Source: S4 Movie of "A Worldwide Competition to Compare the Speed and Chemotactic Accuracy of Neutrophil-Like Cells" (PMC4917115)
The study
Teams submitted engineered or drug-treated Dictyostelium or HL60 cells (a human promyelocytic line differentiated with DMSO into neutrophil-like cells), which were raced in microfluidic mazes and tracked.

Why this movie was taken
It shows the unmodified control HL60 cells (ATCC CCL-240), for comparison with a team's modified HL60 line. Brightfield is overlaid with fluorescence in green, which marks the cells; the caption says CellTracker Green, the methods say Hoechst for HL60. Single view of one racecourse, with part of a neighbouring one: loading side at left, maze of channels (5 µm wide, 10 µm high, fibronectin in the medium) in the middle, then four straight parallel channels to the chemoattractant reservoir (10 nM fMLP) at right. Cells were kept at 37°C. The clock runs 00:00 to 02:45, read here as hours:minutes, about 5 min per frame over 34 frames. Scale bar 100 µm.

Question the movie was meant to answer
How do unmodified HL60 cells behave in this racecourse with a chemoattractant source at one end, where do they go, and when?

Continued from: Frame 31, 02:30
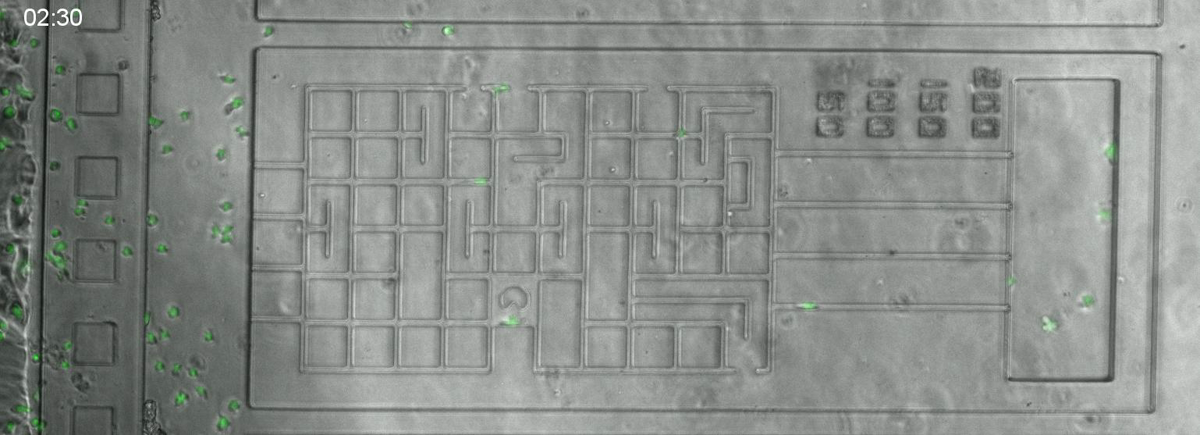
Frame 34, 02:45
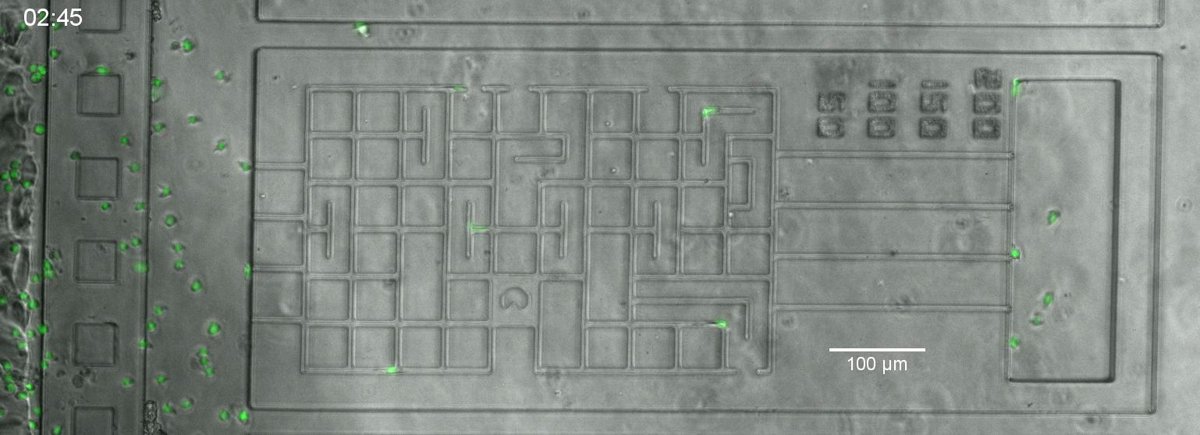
The backtracking HL60 cell has apparently rejoined the reservoir, so the finishers end as six and none is left in the exit channels. If it is the cell at the lowest exit mouth at 02:35, it returned at about 44 µm/min; one finisher is hard to separate then, but six are again likely at 02:40 and 02:45. I overread its departure: it was probably a brief excursion, reversed by repolarisation or residual fMLP. By 02:45 three finishers lie along the wall near the exits, which fits wall-following roaming.

No further cell finishes. In the maze, one cell lingers at a mid-maze blind spur, and another probably moves in and out of a blind branch near the exit side, though a brighter neighbour may have replaced it by 02:45. The lower cell leaves the outermost channel, covering about 21, then 26 µm/min, but only reaches the far corner of the closed lower block, where earlier cells also lost time. Two entry-side cells lack secure matches, so reversal is possible. Most cells remain outside. Unmodified cells therefore crawl fast and can finish, but entry and branch choice limit them.

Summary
DMSO-differentiated HL60 cells crawl by amoeboid motion. In such cells, fMLP receptor signalling is known to drive actin protrusion at the front while myosin contracts the rear. No labelled cell is evident at 00:00. Cells arrive at the loading side from 00:10, some probably carried by fluid, and spread past the pillars. The first is in the maze at 00:40. Cells inside elongate and mostly cover about 10–30 µm/min, some up to about 40, but they reverse, pause at junctions and visit blind or poorly graded branches. The likely first finisher, a bright cell evident from 01:00, extended into several branches at 01:10 and was in the reservoir by 01:35. A second was there by 01:55, and four more probably by 02:20. Finishers keep roaming, and one apparently backtracked around 02:30 and returned. At 02:45 six cells occupy the reservoir and five the maze, while most remain outside. Individual tracks are tentative because cells were sampled every five minutes.

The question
The movie answers this partly. Where and when are fairly clear: cells gather at the loading side (00:10–00:45), enter the maze from 00:40, take diverse routes (01:15, 02:00), and reach the fMLP reservoir from 01:35, with six there by about 02:20 and at 02:45. Unmodified cells can therefore crawl fast and finish, but few do, and routing is inefficient; primary neutrophils also take indirect routes toward formyl peptide in mazes (PMC5789854). Net movement toward the source fits chemotaxis but does not prove it: the gradient is unlabelled, no fMLP-free course is shown, and persistent crawling or residual flow could contribute. One course with uncertain matches gives no reliable population speed or accuracy, nor a comparison with the modified line, whose movie already shows cells among the pillars at 00:00.

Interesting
1. Likely matches were often faster in the exit channels (up to about 50 µm/min, with one doubtful match near 70) than in the maze. Resolving competing fronts at junctions may cost time, the gradient may be steeper there, or flow may help; primary neutrophils average about 15 µm/min toward formyl peptide in mazes (PMC5789854). Confidence is moderate to low. Test with seconds-scale imaging of F-actin and myosin in branched and unbranched channels under matched, dye-reported gradients, with beads to report flow.

2. Many cells linger in the open stretch while a minority enters. Finding an entrance may limit recruitment, or differentiation and FPR1 levels may vary. The lingering is clear; its cause is not. Sort cells by FPR1 or CD11b, vary entrance number, and compare entry.

3. Finishers keep moving, some along walls, and one probably left and returned. A nearly uniform attractant, receptor desensitisation or wall guidance could explain this. Confidence is high for roaming and moderate to low for the excursion. Track individually labelled cells while refreshing fMLP or changing reservoir shape, with and without blocked FPR1 internalisation.

